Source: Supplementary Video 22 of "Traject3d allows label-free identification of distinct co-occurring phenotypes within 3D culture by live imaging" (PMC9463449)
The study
The authors grow human PC3 prostate cancer cells and derived sublines as 3D spheroids from single cells on a thin matrix gel, film them without labels, track each object, and sort its size, shape and movement into computed states (A to P) and time sequences of states (trajectories).

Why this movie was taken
It is one of 23 animations, one per trajectory; this is Trajectory 22. Panels, left to right: (1) motif, letter height giving the proportion of spheroids in each state, built up in time intervals; (2) map of states placed by PCA of their mean features, drawn as representative outlines, with grey lines for transitions between states and circles for staying in a state, darker meaning a higher proportion; (3) phase-contrast image of one computationally chosen representative spheroid, its outline coloured by current state, matching the letters; (4) Area, Displacement and DistanceTraveled against frame number. Images hourly, 10x objective; clock from 1 to 96 h. No scale bar is visible. Which subline or treatment the spheroid came from is not stated.

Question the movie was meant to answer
Which states do spheroids in this trajectory occupy over time, and how do size, shape and movement change?

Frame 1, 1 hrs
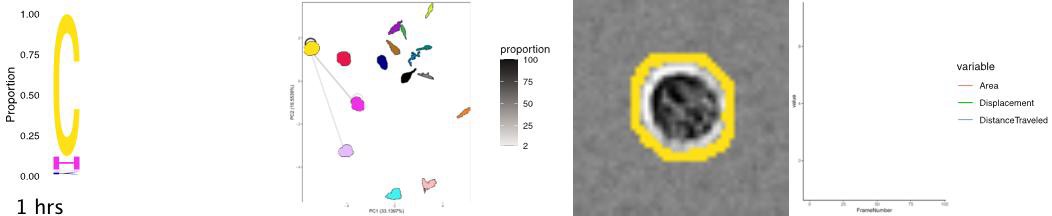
PC3 cells come from a metastatic prostate cancer and lack firm epithelial order. Seeded singly on matrix gel, each can divide into a clonal spheroid. Cadherin adhesion and cortical actomyosin tension tend to keep such a cluster compact and round, while integrin grip on the matrix and Rac-driven actin protrusion let cells spread, elongate or move out. The balance between these varies even among related cells, so co-cultured spheroids can behave differently. The experiment asks how this group divides its time among shape and movement states over four days, and whether growth accompanies migration or invasion.

At 1 h the group is mostly rounded: state C holds roughly 88% of spheroids in this first interval, with a small share in H. The map shows C persisting, plus faint links to two other fairly compact states, so a minority is already exchanging shape. The representative object is nearly circular, with no protrusions, and its continuous bright phase halo fits a thick, rounded body that has not spread on the matrix. Its mottled interior shows no cell borders; single-cell seeding makes one cell likelier than a tight cluster, but this frame cannot prove it. Roundness probably reflects cortical tension with limited matrix engagement, but one frame says nothing about viability, growth or motility; the measurement traces are still empty.

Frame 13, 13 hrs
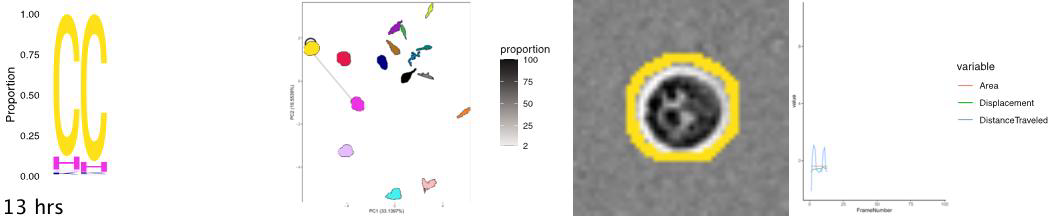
The group has become slightly more committed to compact rounding: C now holds about 91% of spheroids, H has shrunk, and the faint route from C to one of the compact states has dropped out, leaving only the exchange with H. Cortical tension therefore probably still outweighs matrix-driven spreading.

The representative spheroid stays circular and without protrusions for all 12 hours, yet its interior is active. The mottling reorganises within a few hours, and dark spots in paler surroundings appear and shift, with one off-centre spot dominating from about 6 h. These could be nucleoli, which are often prominent in PC3 cells, or vacuoles; their shifting suggests a live, remodelling body, but I see no division.

The body also enlarges modestly: its outline encloses about 14% more area at 8 to 13 h than in the first six hours. DistanceTraveled spikes near 3 and 11 h, but this cannot be read as the spheroid rocking or rolling: the traces look like averages over the whole trajectory, and other trajectories of the study spike at the same hours, so a shared shift of the imaging field is likelier than cell movement.

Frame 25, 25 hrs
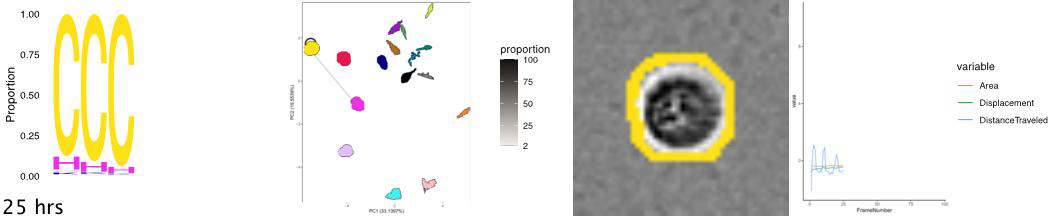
The representative spheroid probably goes through mitosis without completing cell separation. Until 21 h a strong dark spot sits inside a paler zone with a smaller one beside it, which looks like a nucleus with nucleoli. By 22 h these spots have dissolved into even mottling within a round, sharply rimmed body. At 23 h a lobe bulges from one flank, set off by a dark crease, and by 24 h it is gone: one round body remains, with two small spots beside a pale streak, and by 25 h several small spots. Nucleoli break down in mitosis and re-form from small bodies that coalesce (PMC5705821), so loss before the bulge and return after it fit nuclear division with a cleavage furrow that started and regressed. A large bleb pushed out by cortical pressure could give the lobe too, and no two daughters are seen.

The outline area stays level through this interval, so the event brings no immediate enlargement. DistanceTraveled has a smaller spike near 20 h, before the bulge and shared with other trajectories, so it does not record this deformation.

The group tightens further, with C near 94% and only a faint link to H.

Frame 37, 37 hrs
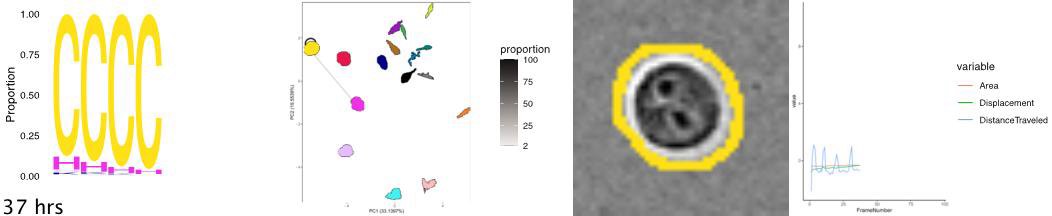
The spheroid now looks as if it holds two nuclei, which makes nuclear division the likelier reading of the events at 22 to 24 h. From 27 to 29 h the scattered dark spots sort into two paler zones with a darker band between them, and by 35 to 37 h each zone carries one dominant dark spot. Nucleoli behave this way after mitosis, re-forming as several small bodies and then fusing. No phase-bright border or cleft separates the zones, whereas in another trajectory of this study dividing cells show such borders clearly. A binucleate cell from failed cytokinesis is therefore more likely than two tightly adherent daughters, although flattened borders could escape this resolution.

From 31 to 37 h the pair of spots turns progressively in one direction, by roughly a quarter turn, so the contents or the whole body may be rotating, as small epithelial clusters do in other systems.

Growth resumes after the event: the outline area rises by about 30% between 25 and 37 h while the body stays round, so enlargement proceeds without spreading. The DistanceTraveled spike near 31 h recurs in other trajectories and says nothing about this spheroid.

The group tightens again, with C near 95%.

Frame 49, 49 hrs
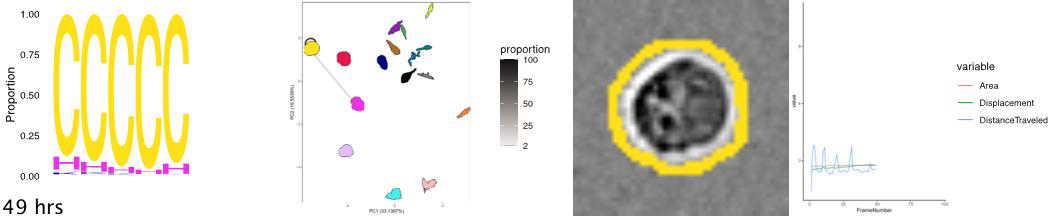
The spheroid spends these 12 hours in what looks like interphase: both dark, nucleolus-like spots persist in their paler zones, whereas mitosis would normally dissolve them. If the nucleus did divide near 23 h, this suits the growth period before another round, as PC3 cells typically take a day or more to double. The outline area accordingly rises by another 10 to 15%, so the body keeps growing, more slowly than in the previous interval.

The interior still rearranges. The axis joining the spots swings one way until 39 h, then slowly reverses, most clearly by 47 h, so the contents rock rather than rotate steadily. By 49 h both spots lie toward one flank, beside coarse dark material, with a smoother region opposite. That could be nuclei shifting off centre or the body tilting; no cell border separates them.

The edge becomes slightly angular but sends out no protrusion. At 47 h a faint fine line does run out from one edge into the gel, perhaps a strand of matrix or a very thin cell process. In the group, H recovers to roughly 6% as C slips to about 92%, so tightening has paused, probably through modest shape exchange between these two compact states.

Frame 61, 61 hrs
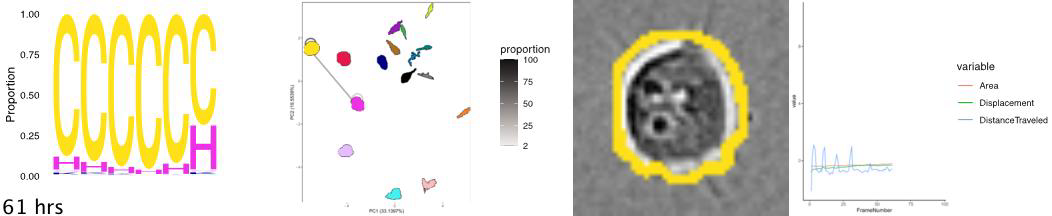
The spheroid begins to engage the matrix while it keeps growing. It is round to slightly angular until about 54 h, then becomes an oval with a corner at one end, about 1.2 times longer than wide by 57 to 61 h. From 54 to 62 h fine dark lines run out from the body into the gel, near this corner and on the opposite side. They could be matrix strands pulled taut or very thin cell processes, and either would fit traction through local adhesions. The halo dulls along the cornered flank from 57 h, possibly because that edge thins onto the gel. The outline area rises by about 25% over these 12 hours, part of which may be flattening.

Both nucleolus-like spots persist with little further turning, giving no sign of mitosis. Their shared off-centre position, with no border between them, fits a binucleate cell, or even one nucleus with two nucleoli, better than two daughters.

The group loosens too: in the newest interval C falls to roughly 68% while H rises to about 27%, and the C-to-H route darkens as H gains a faint persistence circle. No elongated state is recruited. Growth, softer cortical tension or firmer matrix grip could each drive this.

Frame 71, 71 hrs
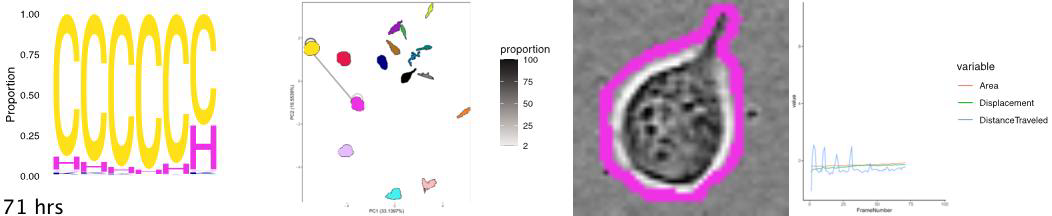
The spheroid now switches between reaching onto the matrix and rounding up, with a probable second mitosis in between. At 63 h it extends a tapered protrusion from the corner where fine lines entered the gel, probably by Rac-driven actin assembly and integrin grip, while both nucleolus-like spots remain sharp. By 64 h the protrusion has retracted, the outline area has dropped by about a quarter, the body is almost perfectly round and the spots have dissolved into coarse mottling, then near-smooth texture at 65 h. Losing all of these together fits mitotic entry, when cells release adhesions and raise cortical tension, about 42 h after the suspected first round. Several small spots re-form from 66 to 69 h, as nucleoli do afterwards, yet no furrow, border or daughters appear, so cytokinesis probably failed or was skipped again.

By 70 h a nub, and by 71 h a longer protrusion, emerges from roughly the same flank, perhaps guided by surviving matrix contacts. The body has re-expanded beyond its size before rounding. Its travel cannot be judged, because the view follows it and the traces look like group averages.

Both long protrusions coincide with a C-to-H switch, so H can reflect a process as well as looser compaction. Group proportions are unchanged, with H near 27%.

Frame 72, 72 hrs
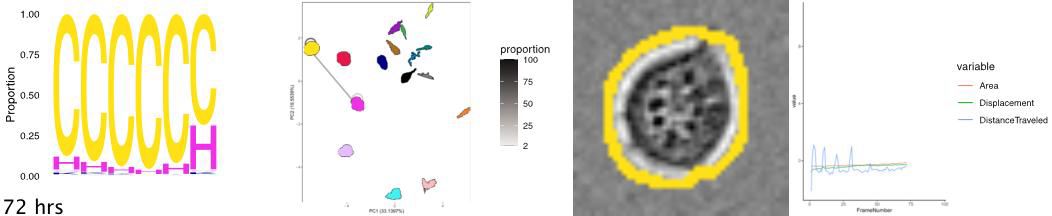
The spheroid pulls its long protrusion back within a single hour and returns from H to C, so this reach toward the matrix did not immediately become spreading. Actomyosin contraction has probably overcome a weak integrin grip at the tip, which let go. A blunt corner remains on the flank where the process had been, and the body stays an oval about 1.25 times longer than wide.

This retraction differs from the one at 64 h. The internal spots stay in place: the two strong spots on one side and the one below them are still recognisable, and others look sharper around a paler centre. The outline area falls by only about 4%, and the body does not round up fully. Mitotic entry is therefore unlikely here, and the contrast strengthens the case that the complete rounding, shrinkage and loss of spots at 64 h were mitotic. With so many spots, they could be nucleoli in more than one nucleus, or vacuoles.

The group proportions do not visibly change.

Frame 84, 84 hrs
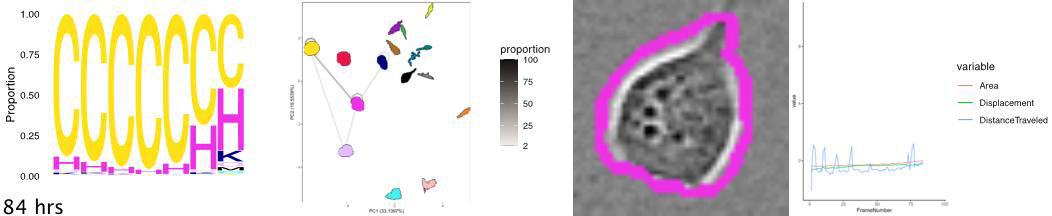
The spheroid keeps a standing grip on the matrix and twice turns it into a protrusion. At 73 h it re-extends a short tapered tip from the familiar upper corner and is classed H for that hour, then returns to C at 74 h. It does not round up afterwards: the upper corner persists, a second corner marks the opposite pole from about 74 h, and the body stays lemon-shaped, about 1.2 times longer than wide. From 78 h its halo dulls along one lower flank, probably as that edge flattens onto the gel, and by 82 h a third corner appears on that side. By 84 h the upper corner again extends into a tapered protrusion, switching C to H. A surviving adhesion or polarity cue probably guides regrowth.

Three dark spots persist in an arc, which argues against mitosis. The many spots of 72 h may have coalesced, as nucleoli do, although focus or vacuoles remain possible. The outline area grows by about 10%. The DistanceTraveled spikes near 73 and 77 h recur in other trajectories, so they do not show this spheroid moving.

In the group, C falls to about 46% and H reaches about 38%. K appears near 6%, with a faint route from H, and faint routes join C and H to another compact state, so shapes are diversifying.

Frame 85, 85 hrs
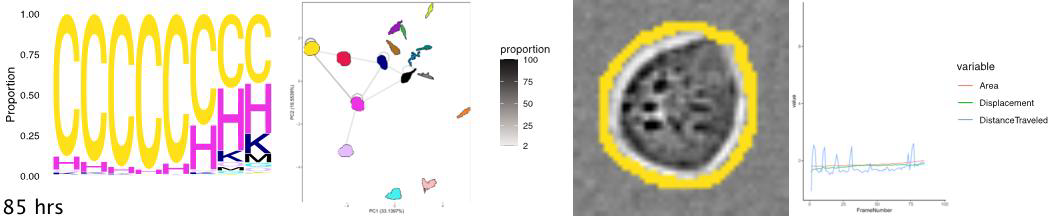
The spheroid withdraws its new protrusion within an hour and rounds back from H to C, so the renewed grip on the matrix at 84 h was as brief as the earlier attempts. Actomyosin contraction probably outpulled a weak tip adhesion again. A blunt corner still marks that flank, so a polarity cue or residual adhesion may survive there. The three dark spots keep their arc and the outline area does not fall, which argues against mitotic rounding. Smaller spots look sharper, perhaps because the contracted body is thicker or the focus differs.

The group diversifies more durably. In the newly opened interval C is near 42% and H near 31%, while K grows to roughly 12% and M to about 6%. Faint new routes run from H and K toward M and directly between C and K, while the link from C to the pale compact state has gone. A minority is therefore leaving compact rounding for more irregular shapes, whereas this representative keeps returning to it.

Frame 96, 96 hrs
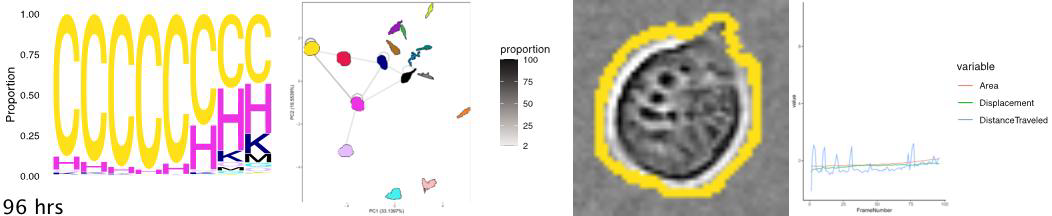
The spheroid spends its last hours pulling on the matrix from two opposite ends without committing to spread. From 87 to 93 h the lower pole stays a corner opposite the upper one and the body is angular and tapered at both, probably because tension focuses on two small adhesions. The lower corner has rounded off by 94 to 96 h, while a short process regrows from the familiar upper flank. The body stays in C throughout, so a short process is not enough to bring H.

Dark spots persist, one lengthening from about 88 h and others pairing later, which argues against mitosis but does not separate nucleoli from vacuoles. Fine streaks fan across the opposite side by 94 to 96 h; cytoskeletal bundles or surface folds are guesses. The outline area grows by about another 14%, so enlargement continues to the end.

The group proportions hold. Over four days, compact rounding dominates and then partly gives way to H, K and M. This representative instead roughly triples its projected area as one body with no internal borders, while probing the matrix repeatedly. Its net migration is unknown, because the view follows it and the traces look like group averages.

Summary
Cortical tension tends to keep PC3 bodies round, helped by cadherin adhesion where several cells are present; integrin grip and actin protrusion pull them outward. Until 60 h tension probably dominates, with C holding about 88–96% of the group. From 61 h H reaches about 27%; from 73 h H is near 38% and K appears, and from 85 h K and M are clear minorities.

The representative is probably one enlarging cell. Its outline area is level between about 8 and 25 h, then rises steadily to roughly three times its starting value by 96 h. No border ever divides it. Its nucleolus-like spots dissolve at 22 h and again at 64 h. The first loss is followed by a one-hour lobe at 23 h and then by two spot-bearing zones in one body. The second comes with loss of a protrusion, a drop of about a quarter in area and full rounding. Both fit mitosis without completed cytokinesis.

The body becomes oval with a corner from about 54 h, as fine lines appear in the gel around it. It extends protrusions at 63, 71, 73 (short), 84 and 96 h (short); the first four retract within about an hour.

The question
The trajectory starts in C, with minor H, and stays there for five 12 h intervals. It shifts toward H at 61 h (about 68% C, 27% H), then 46% C, 38% H and 6% K from 73 h, ending near 42% C, 31% H, 12% K and 6% M. C–H exchange is the main route throughout; late faint links join H to K and M, C to K, K to M, and both C and H to another compact state, the C link being lost by 85 h. The representative is C except for single hours of H at 63, 71, 73 and 84 h, each with a protrusion.

The Area and Displacement traces rise gently. They look like averages over the trajectory, since they ignore sudden size changes of the representative. The DistanceTraveled spikes near 3, 11, 20, 31, 73 and 77 h recur at the same hours in other trajectories, so they probably record a shared disturbance of the imaging, not bursts of motility. The frames at 1, 37, 61, 73, 84, 85 and 96 h show the state and shape changes. The answer is clear for state occupancy and for growth of this one example, but weak for movement: the view follows the body, units are unreadable and no spread across spheroids is given.

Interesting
1. The representative seems to become a giant multinucleate or polyploid cell rather than a multicellular spheroid. Tumour cells can divide nuclei without cytokinesis (PMC9957731), and large polyploid PC3 cells are known after chemotherapy (PMC11527255); no treatment is stated here. My confidence is moderate: borders could be too flat to see, and the spots could be vacuoles. H2B and membrane reporters, nucleolar staining and confocal imaging would decide.

2. Protrusions regrow from roughly the same flank at 63, 71, 73, 84 and 96 h, after recoil each time and even across the rounding at 64 h. Fine lines mark this flank from 54 h, so a matrix track, retained adhesion or polarity cue could guide regrowth. I am fairly confident of the recurrence, less of the cause. Film LifeAct and paxillin reporters every few minutes with matrix fibre imaging and integrin β1 blockade.

3. The group leaves C mainly from 61 h. A size threshold, matrix softening or remodelling, or changing medium could trigger this. I am confident of the timing to within the 12 h bins, not the cause. Compare exit times with individual size, vary matrix age at seeding, refresh medium, and inhibit proteases or ROCK.

